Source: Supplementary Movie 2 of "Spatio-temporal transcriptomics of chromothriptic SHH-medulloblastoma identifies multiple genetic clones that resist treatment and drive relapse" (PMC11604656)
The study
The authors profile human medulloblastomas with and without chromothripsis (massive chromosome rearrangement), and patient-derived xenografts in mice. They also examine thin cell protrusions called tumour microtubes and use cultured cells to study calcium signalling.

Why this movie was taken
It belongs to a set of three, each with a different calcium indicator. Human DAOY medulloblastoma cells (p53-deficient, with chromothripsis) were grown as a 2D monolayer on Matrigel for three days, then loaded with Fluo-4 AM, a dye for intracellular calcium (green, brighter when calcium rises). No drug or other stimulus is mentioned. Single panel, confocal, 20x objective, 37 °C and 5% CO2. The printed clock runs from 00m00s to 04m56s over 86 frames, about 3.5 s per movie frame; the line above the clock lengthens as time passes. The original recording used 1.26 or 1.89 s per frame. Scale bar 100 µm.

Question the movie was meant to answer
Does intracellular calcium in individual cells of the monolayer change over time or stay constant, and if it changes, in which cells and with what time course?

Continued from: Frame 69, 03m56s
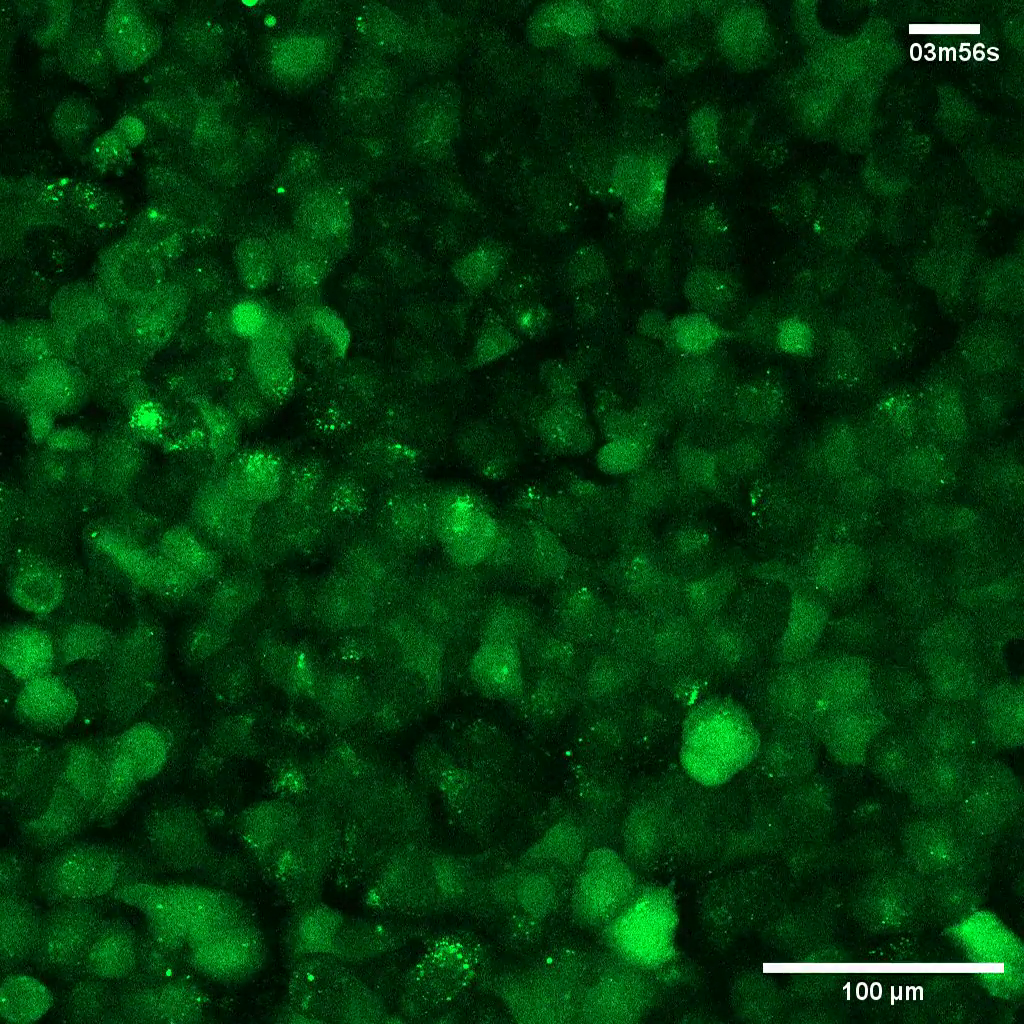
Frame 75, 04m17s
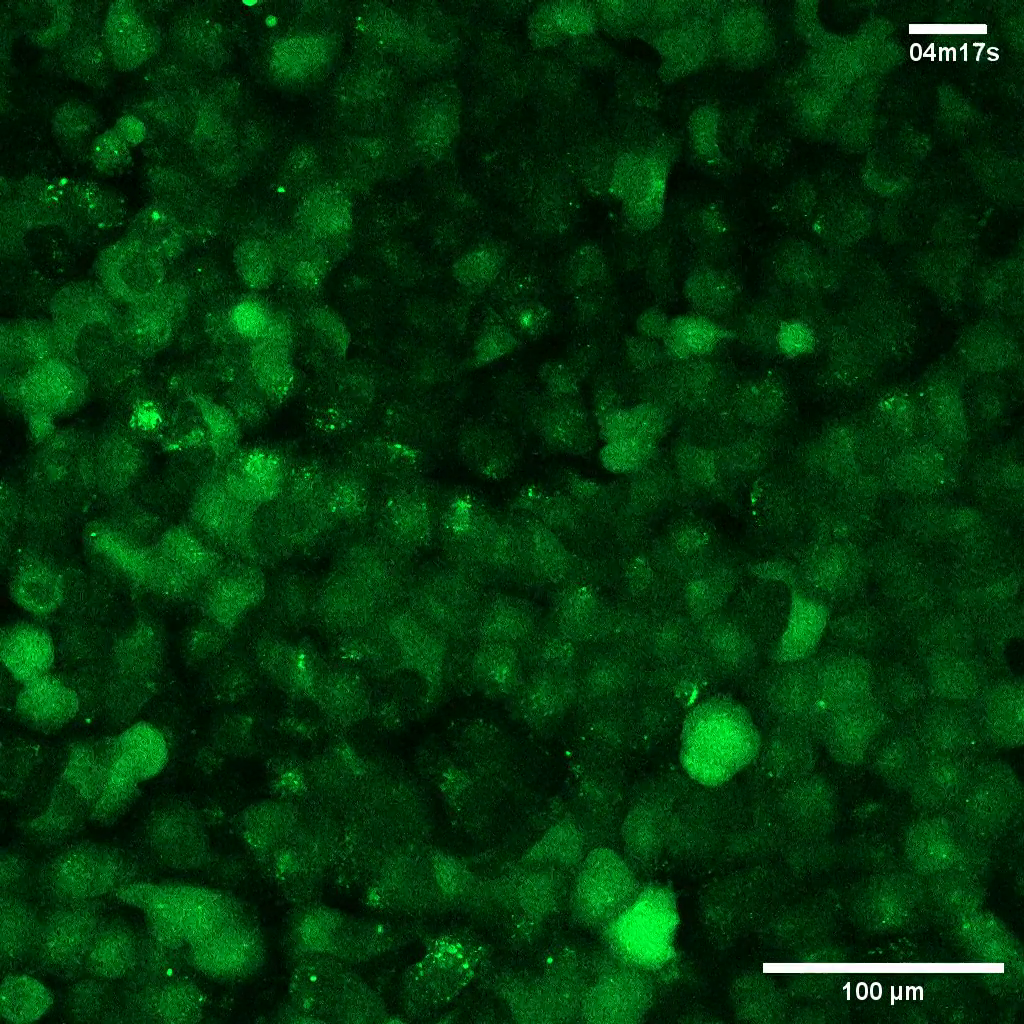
Several DAOY cells end their calcium transients here while others begin, so clearance and new release coexist across an otherwise quiet sheet. The very bright cell at the sheet's far lower edge is still high at 240 s, falls to about half its rise by 247 s and nears baseline only by 257 s. The puncta-bearing cell below the gap loses most of its diffuse rise by 247 s but keeps its puncta. A cell farther below it and the crescent-shaped cell decline over similar seconds. Release or entry has probably stopped in each, with SERCA and plasma-membrane pumps clearing calcium at different net rates.

The oval cell stays raised to about 247 s and dims by 251 s. The cell directly touching it, quiet until now, brightens by 257 s, when the oval is also partly raised. This is not the separate round cell above, which stays dark. Contact with the oval did not make this neighbour respond during its earlier firings, so any gap-junction coupling between them is not obligatory.

Separately, the tapered cell along the dark gap climbs again to 257 s, and a left-side cell rises from about 253 s. The cell with the thin process and the round cell change little, and no wave spreads.

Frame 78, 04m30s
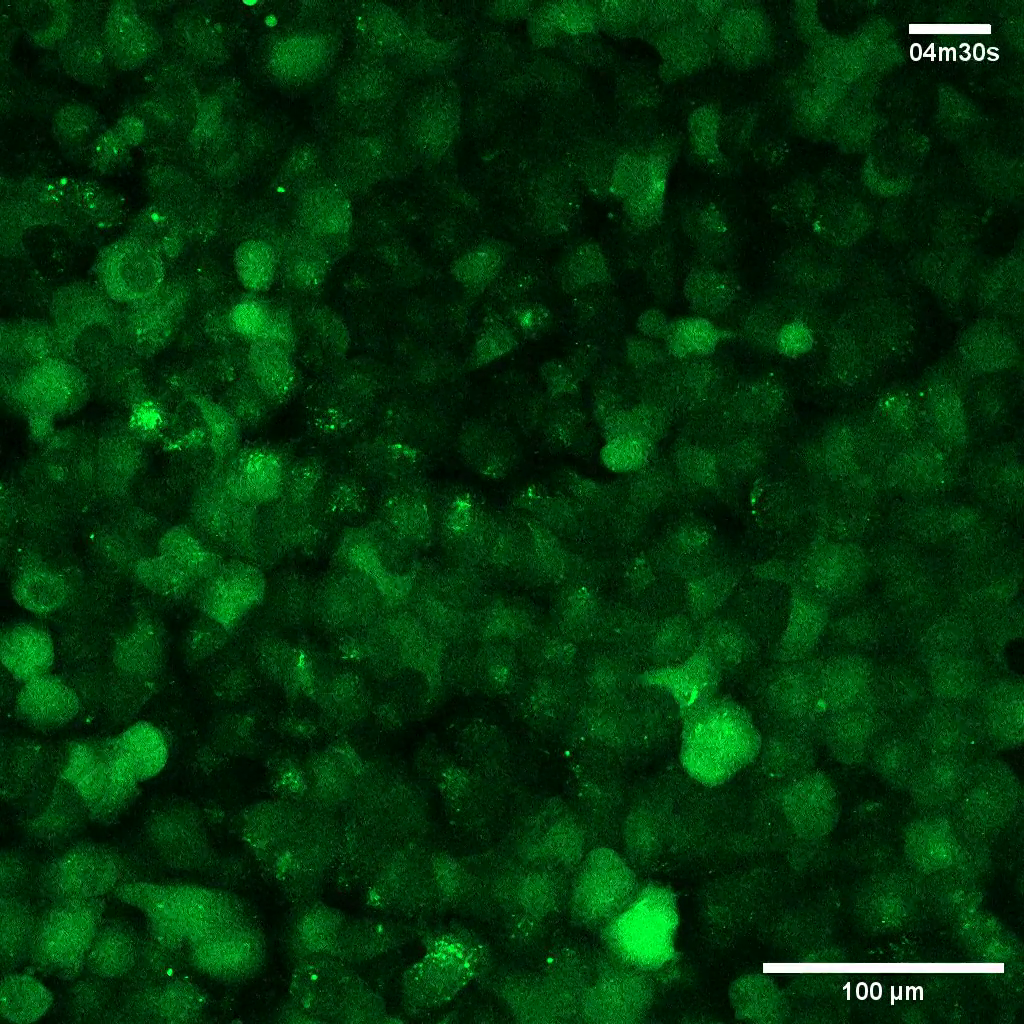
The tapered DAOY cell touching the large bright cell fires yet again, with uneven spacing: about 60 s between its signals at 120 and 181 s, then nearly 90 s. Little beyond its punctum stands out through 266 s, then body and pointed process are both bright by 270 s. That abrupt whole-cell filling again suggests regenerative release, probably through IP3 receptors after the ER refilled, although calcium entry remains possible. The large cell does not brighten beforehand, so no visible signal from it is needed.

By the gap, the cell touching the oval is raised at 257–260 s and fades by 270 s, while the oval strengthens from 260 to 270 s. The separate round cell above them flares briefly at 260 s, as it did shortly before several earlier oval rises. Either cell, or neither, could have influenced the oval, so ATP, gap junctions and coincidence all remain open.

The tapered cell along the dark gap is declining at 260 s and nears baseline by 266 s, as clearance overtakes supply. The elongated left-side cell also recovers, while the angular mid-sheet cell becomes distinct again by 270 s and a round cell beside the bright round body begins to brighten. Activity stays asynchronous.

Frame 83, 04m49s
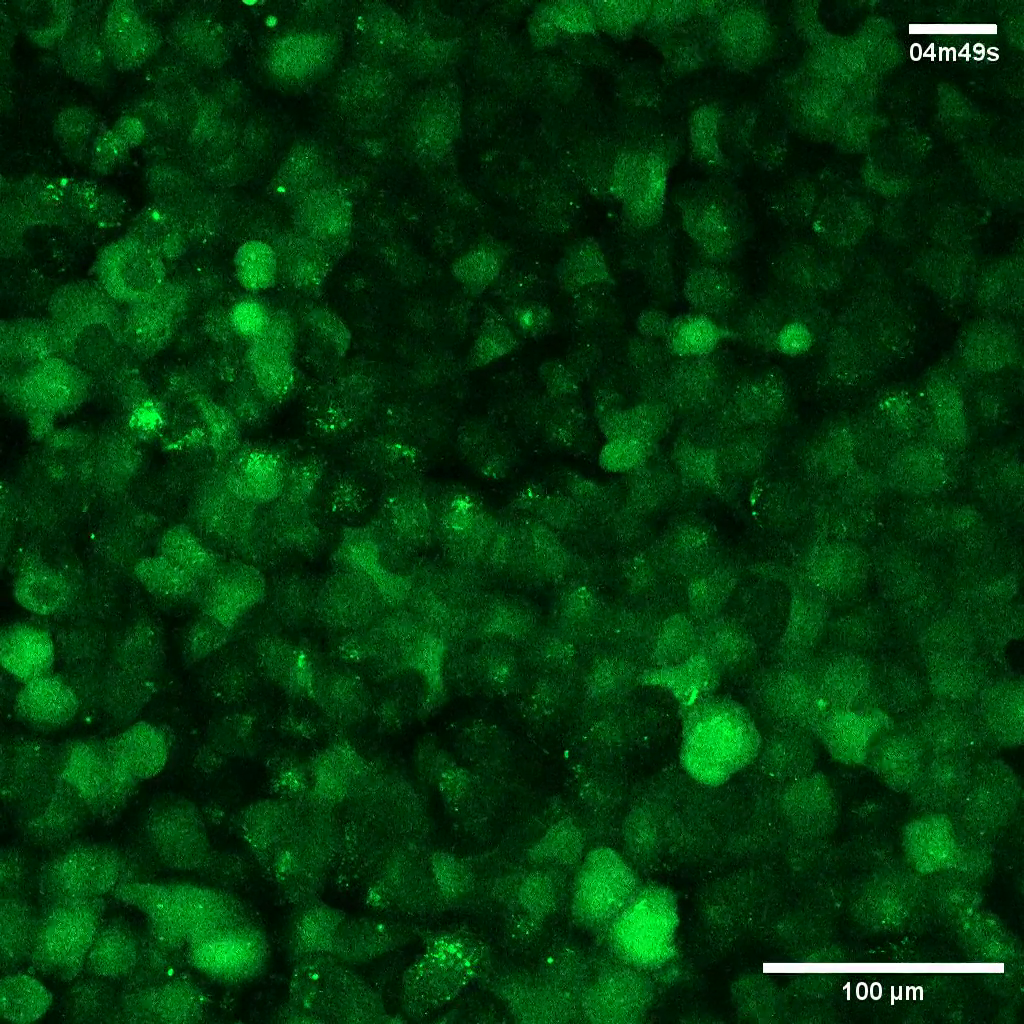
DAOY cells are still switching calcium on and off individually. A polygonal cell to one side of the large bright cell, last strongly active near 111 s, gains little until 281–283 s, then is bright to its pointed corners by 289 s, which suggests rapid release, probably through IP3 receptors, or calcium entry. A four-sided cell farther out climbs gradually from about 274 s, so its supply exceeds pumping only slowly.

The intensely bright cell low in the sheet dims gradually while the cell pressed against it brightens by 289 s. Opposite changes across one contact argue against a focus shift and suggest that calcium elevation contributed to its brightness. Local ATP or gap-junction signalling could connect them, but so could chance.

The tapered cell against the large bright one stays near its 270–274 s level through 289 s, as if continued release or entry balances clearance, and the oval cell also remains raised. An angular cell above the gap, which fired near 41 and 189 s, rises by 274–277 s, peaks around 277–281 s and is mostly recovered by 289 s. The whole field dimmed by about a tenth towards 270 s and regains it here, so only rises well above that count as signals. No wave crosses the sheet.

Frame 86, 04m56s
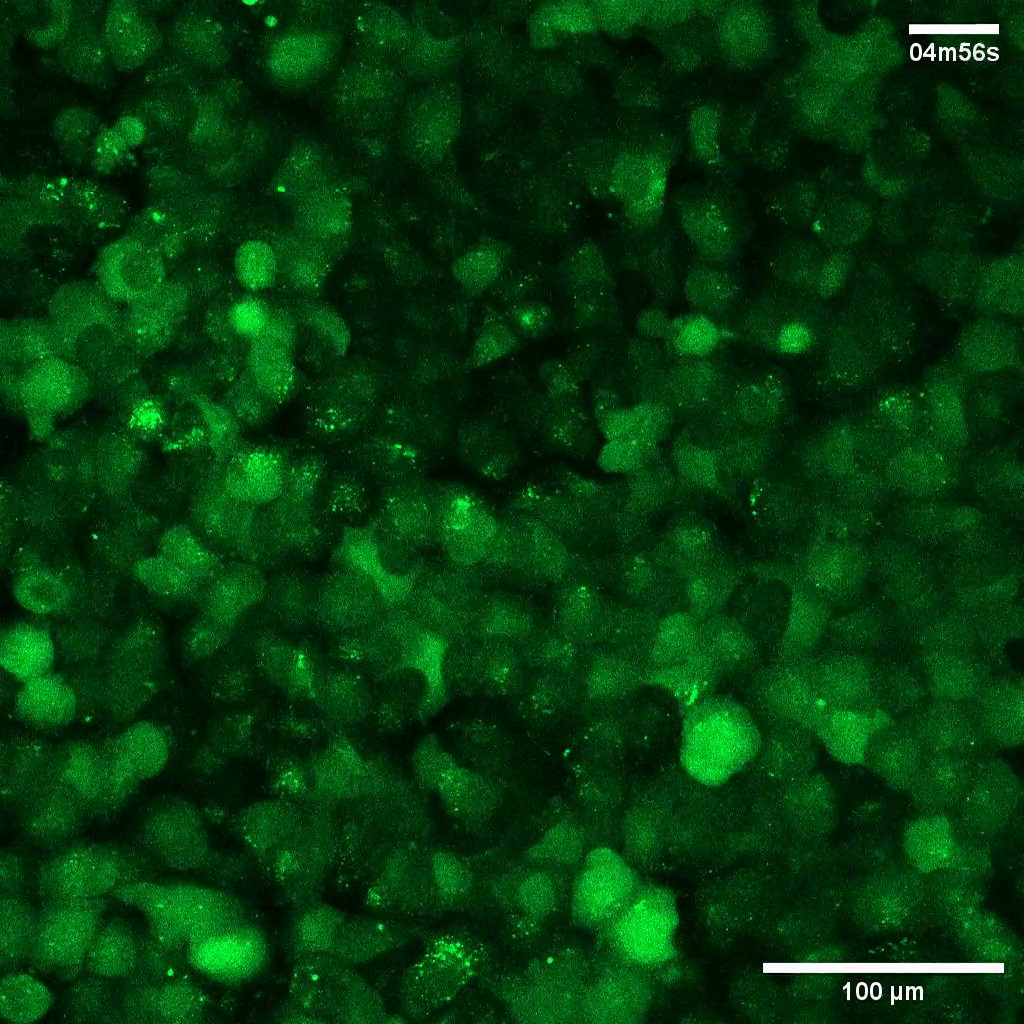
DAOY cells are still starting and ending calcium transients as the recording closes. The tapered cell against the large bright cell stays high to 291 s, then begins to fade, with over half its rise still present at 296 s, so clearance is only starting to overtake supply. By the gap, the oval cell dims at 294 s as the cell touching it brightens. These two do not show a consistent order, which suits shared ATP, two-way coupling or coincidence better than one-way triggering. The puncta-bearing cell below the gap has regained diffuse signal since about 289 s, probably a new release, and the star-shaped mid-sheet cell, active near 43 and 119 s, climbs from 283–289 s to a peak near 294 s.

Over five minutes, then, calcium does not stay constant: scattered cells fire transients of seconds to tens of seconds, some repeatedly and irregularly, while many stay quiet. No sheet-wide wave appears, and neither the calcium source nor the coupling route is resolved.

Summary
DAOY cells in this unstimulated sheet fire calcium transients as scattered individuals, seen as Fluo-4 brightening and dimming within largely stable outlines. Some peaks are brief: the left-edge round cell rises at 154 s, peaks at 156 s and has largely recovered by 164 s. Others last tens of seconds. The elongated left-side cell fires near 17, 141 and 240 s, with a second peak at 164 s before it recovers, and takes about 50–65 s to clear each of its first two episodes. The oval cell beside the gap holds its first elevation for about 25 s from 39 s, then fires irregularly, including at 85–90, 107, 130, 189, 211 and 234–247 s. The tapered cell against the large bright cell signals near 5, 52, 120, 181–194 and 270–291 s. No wave crosses the sheet.

In other cells, IP3-receptor release, store-operated entry and clearance by SERCA and plasma-membrane pumps produce such signals, and migrating glioblastoma cells show oscillations with periods of tens of seconds (PMC6213908). That is the likely mechanism here, but the movie does not identify the source.

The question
The movie clearly shows that the calcium signal changes over time, and that it does so in individual cells. A cell at the sheet's far lower edge peaks near 94 s and again near 234 s, returning close to baseline between and after. About a fifth of the cell-covered area brightens by more than half within roughly 35 s at least once; much of the rest changes little, and the large bright cell is steady throughout. The companion recordings with Calbryte 590 and Rhod-2 show comparable activity in other fields.

The time course is answered only partly. Transients usually last seconds to tens of seconds, but frames are spaced irregularly, 1–8 s apart, which blurs onsets. Fluo-4 gives no absolute concentration, the whole field dims by about a tenth towards 270 s and then recovers, and active cells were not counted one by one.

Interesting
First, a round cell above the oval flares at about 30, 77, 113, 162, 206 and 260 s, roughly every 45 s, and the oval rises within about 5–17 s of each flare, once only weakly. They do not visibly touch, so ATP could carry a signal. But the oval also fires without it, the time-shifted correlation is weak (about 0.3, no better than 1 in 10 shifted traces), and active sites 25–40 µm apart are no more correlated than distant ones. The cell that does touch the oval responds only after 251 s. Confidence in coupling is low. Longer recordings, then apyrase, P2Y blockers or connexin knockdown, would test it.

Second, many cells fire repeatedly at uneven intervals. IP3-receptor spiking is known to be random from spike to spike (PMC2917103), so no changing input is needed. Yet Fluo-4 itself buffers calcium and induced spikes in brain-slice neurons (PMC2835761), and Calbryte 590 and Rhod-2 are also synthetic chelating dyes. Confidence is high for repetition and low for cause. A genetically encoded indicator, lower dye loading, calcium-free medium and IP3-receptor or Orai inhibition would separate these explanations.

Third, a round cell switches on at 86–90 s and stays bright to the end, and a cell whose thin process points towards it switches on at 221–223 s and also stays bright. These are sustained steps, not repeated firing. The round cell becomes more compact late in the movie, so shrinkage or dye concentration may add to any calcium rise, and the process fades from view before reaching it. Confidence in transfer is low. A ratiometric dye, a membrane label and uncaging calcium in one cell would test elevation and transfer.

